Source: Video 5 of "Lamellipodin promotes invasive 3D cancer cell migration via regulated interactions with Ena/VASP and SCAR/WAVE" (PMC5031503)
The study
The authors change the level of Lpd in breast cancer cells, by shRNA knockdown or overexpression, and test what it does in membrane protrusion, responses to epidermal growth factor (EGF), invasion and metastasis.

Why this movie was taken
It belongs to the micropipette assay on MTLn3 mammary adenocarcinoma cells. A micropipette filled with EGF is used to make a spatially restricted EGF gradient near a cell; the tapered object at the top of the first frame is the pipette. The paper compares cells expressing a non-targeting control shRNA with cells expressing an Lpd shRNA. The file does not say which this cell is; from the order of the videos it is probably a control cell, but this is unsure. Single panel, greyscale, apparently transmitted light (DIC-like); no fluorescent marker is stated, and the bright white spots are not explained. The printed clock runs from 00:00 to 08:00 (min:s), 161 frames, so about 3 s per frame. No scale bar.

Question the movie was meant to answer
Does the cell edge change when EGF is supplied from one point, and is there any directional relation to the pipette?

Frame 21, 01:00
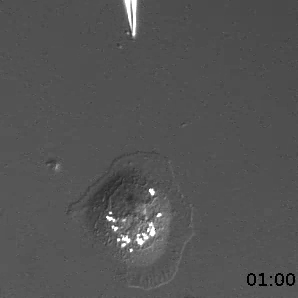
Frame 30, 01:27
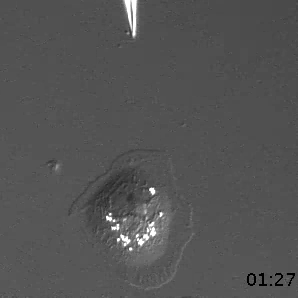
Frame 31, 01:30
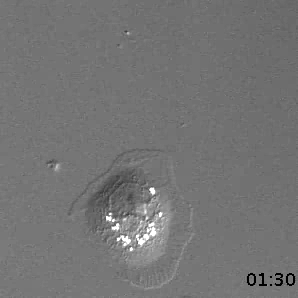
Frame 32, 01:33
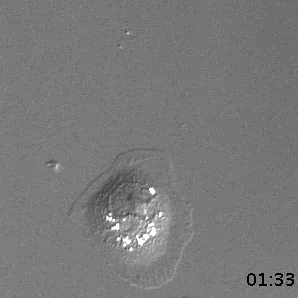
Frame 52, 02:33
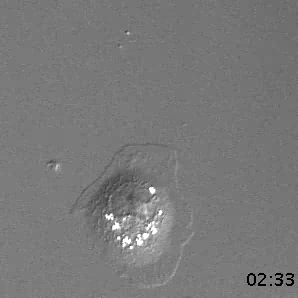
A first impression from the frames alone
Radial ribs at the two ends seem to follow the cell's extension and stall together. Seen: the far lamella has sharp, roughly evenly spaced radial ribs at about 01:00. They soften from about 01:48 to 03:40 while the opposite edge is advancing. They return from about 06:09 and stay sharp to the end. The front sheet has no clear ribs while it advances. It develops a similar, stationary fan of ridges from about 04:30, as it stalls. The notes treat the two sets separately. Inference: both sets could report one cell-wide state, such as membrane folds drawn flat during extension and released when protrusion stops, or actin bundles revealed as the sheets contract. A fold reserve at the far end paying for extension at the front would be an interesting coupling, but it is a guess.

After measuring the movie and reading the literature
Rear ribs' return fits rear shrinkage better
In one crawling cancer cell, fine radial ribs in the thin rear sheet fade and later return; the return comes about two minutes after the front has stopped, as the rear itself pulls in, so the ribs do not simply follow the front's growth.

Limits first: this is one cell and one slow cycle. A second control cell and any actin, membrane or adhesion marker, which a mechanism would need, are not available, and the circular-shift test did not reach significance (p=0.096 for rear speed, 0.27 for front speed).

The ribs are real. In the thin sheet away from the pipette, a row of roughly radial lines is crisp at the start, softens over the second and third minutes, and is crisp again after six minutes. Along an arc following the moving edge, contrast falls from about 0.043 to 0.019 and returns to 0.047, over a floor of 0.003-0.005. When the pipette leaves at frame 31 the display scale changes and everything loses contrast. Within frames 32-161, however, debris and cell texture are steady while the ribs fall and rise, and drift is at most 0.3 px.

The proposed link to the front does not hold. The front advances steadily from the first frame to about frame 80. Rear ribs are strongest at 5.8 px/min of front advance and weakest at 5.6 px/min. After the stop they stay weak; half-recovery is at frame 126, about 2.3 min later. The front's ridges come earlier (frame 95) and are wider spaced. The late rear pattern does not match the early one in place (r=-0.12; 0.36 at best shift), so it is not simply the same folds reopening. In the first reader's favour, front and rear contrast correlate over frames 35-158 (+0.70), so a shared, delayed cause such as EGF remains open.

The return fits the rear's own retraction better: half-rise at frame 130, rho +0.81 in frames 35-158, and the sheet shortens from about 24 to 16 px. Several measurements go against a simple rule. Ribs are strong at the start with a stationary rear, fade as the rear begins to creep in, and the whole-movie correlation is only +0.17. Local contraction or anchored bundles is therefore an inference about the late phase alone.

A comparable rear array was seen in 0 of 3 other movies, by eye. Figure 4g shows this cell as the control with ribs faintly visible and unremarked; Supplementary Figure 4 already plots the population motion, front levelling off while retraction continues. Radial structures linked to local edge pausing are known (PMC4167701), and contractile wrinkling of lamellipodia has a paper of that title that I could not read. What remains new is a rib time course in one cell; the fold reserve is not supported.

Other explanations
1. Delayed EGF-wide remodelling: EGF loosens actin bundles or contractility, which then recover at both ends (about 30%). For: fade midpoint f39 (01:54) with an almost stationary rear; front and rear ribs both rise late (rho +0.70). Against: rises are about 31 frames apart; no signalling readout; EGF exposure, pipette removal at f31 and the display step overlap.
2. First reader's idea, a cell-wide membrane-fold store drawn flat by front extension and released at stall (about 7%). For: ribs fade during part of the advance, negative correlation with front speed, both ends ribbed at the end. Against: maximal ribs during equally fast advance in f3-28; still low in f85-115 after the stop; rear half-rise about 46 frames (2.3 min) after it; different spacing; late pattern uncorrelated in place with the early one. A strongly delayed tension response is not excluded.
3. Focus, compression or display scaling (about 5% for the whole effect). It explains the step at f30/31, not the later fall and rise with steady debris and texture.
4. Chance coincidence of slow independent processes (about 8%): not testable with one cell, and the circular-shift p values leave room for it.

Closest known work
Nearest opened outside the source: PMC4167701 (opened by keyword). Filopodial shaft adhesions mature only where the neighbouring lamellipodium cycles between protrusion and retraction; they keep radial ventral actin bundles. Same: radial structures linked to local edge pausing and retraction. Different: fibroblasts, fluorescent integrin, spreading front. Left as new: only the time course of rib fade and return in one MTLn3 cell.
PMC5031503 (source, opened): same cell, displacement reported, ribs not analysed.
PMC10449835 (opened): thickness changes in keratocyte lamellipodia, no ribs; its reference list names Lou et al. 2021, Biophys J, 'Elastic wrinkling of keratocyte lamellipodia driven by myosin-induced contractile stress', which I could not find by search and did NOT read. By its title it is probably the nearest in kind; a lead, not a test.
PMC3830201 (opened by keyword): EGF-linked loosening of actin bundles in lamellipodia through Swiprosin-1; relevant to rival 1, no ribs imaged in this way.
PMC6863396 (abstract only): membrane tension and rear retraction. PMC6018151 (abstract only): contractile actomyosin sheets buckle in vitro.

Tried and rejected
Raw frames at gain 2 saturate after f31 and make ribs look lost; frames were background-normalised and averaged over 5. Two front-edge traces failed: one locked onto the cell body, one jumped; the third still slips early, so stall time comes from the kymograph. Front-speed lags of 0-60 frames gave no sharp optimum (rho -0.44 to -0.65). Whole-movie correlations are weak (-0.16 front, +0.17 rear). Not run: rib metric on Videos 3, 4 and 6 (absence is by eye), and any test in a second control cell (no movie).

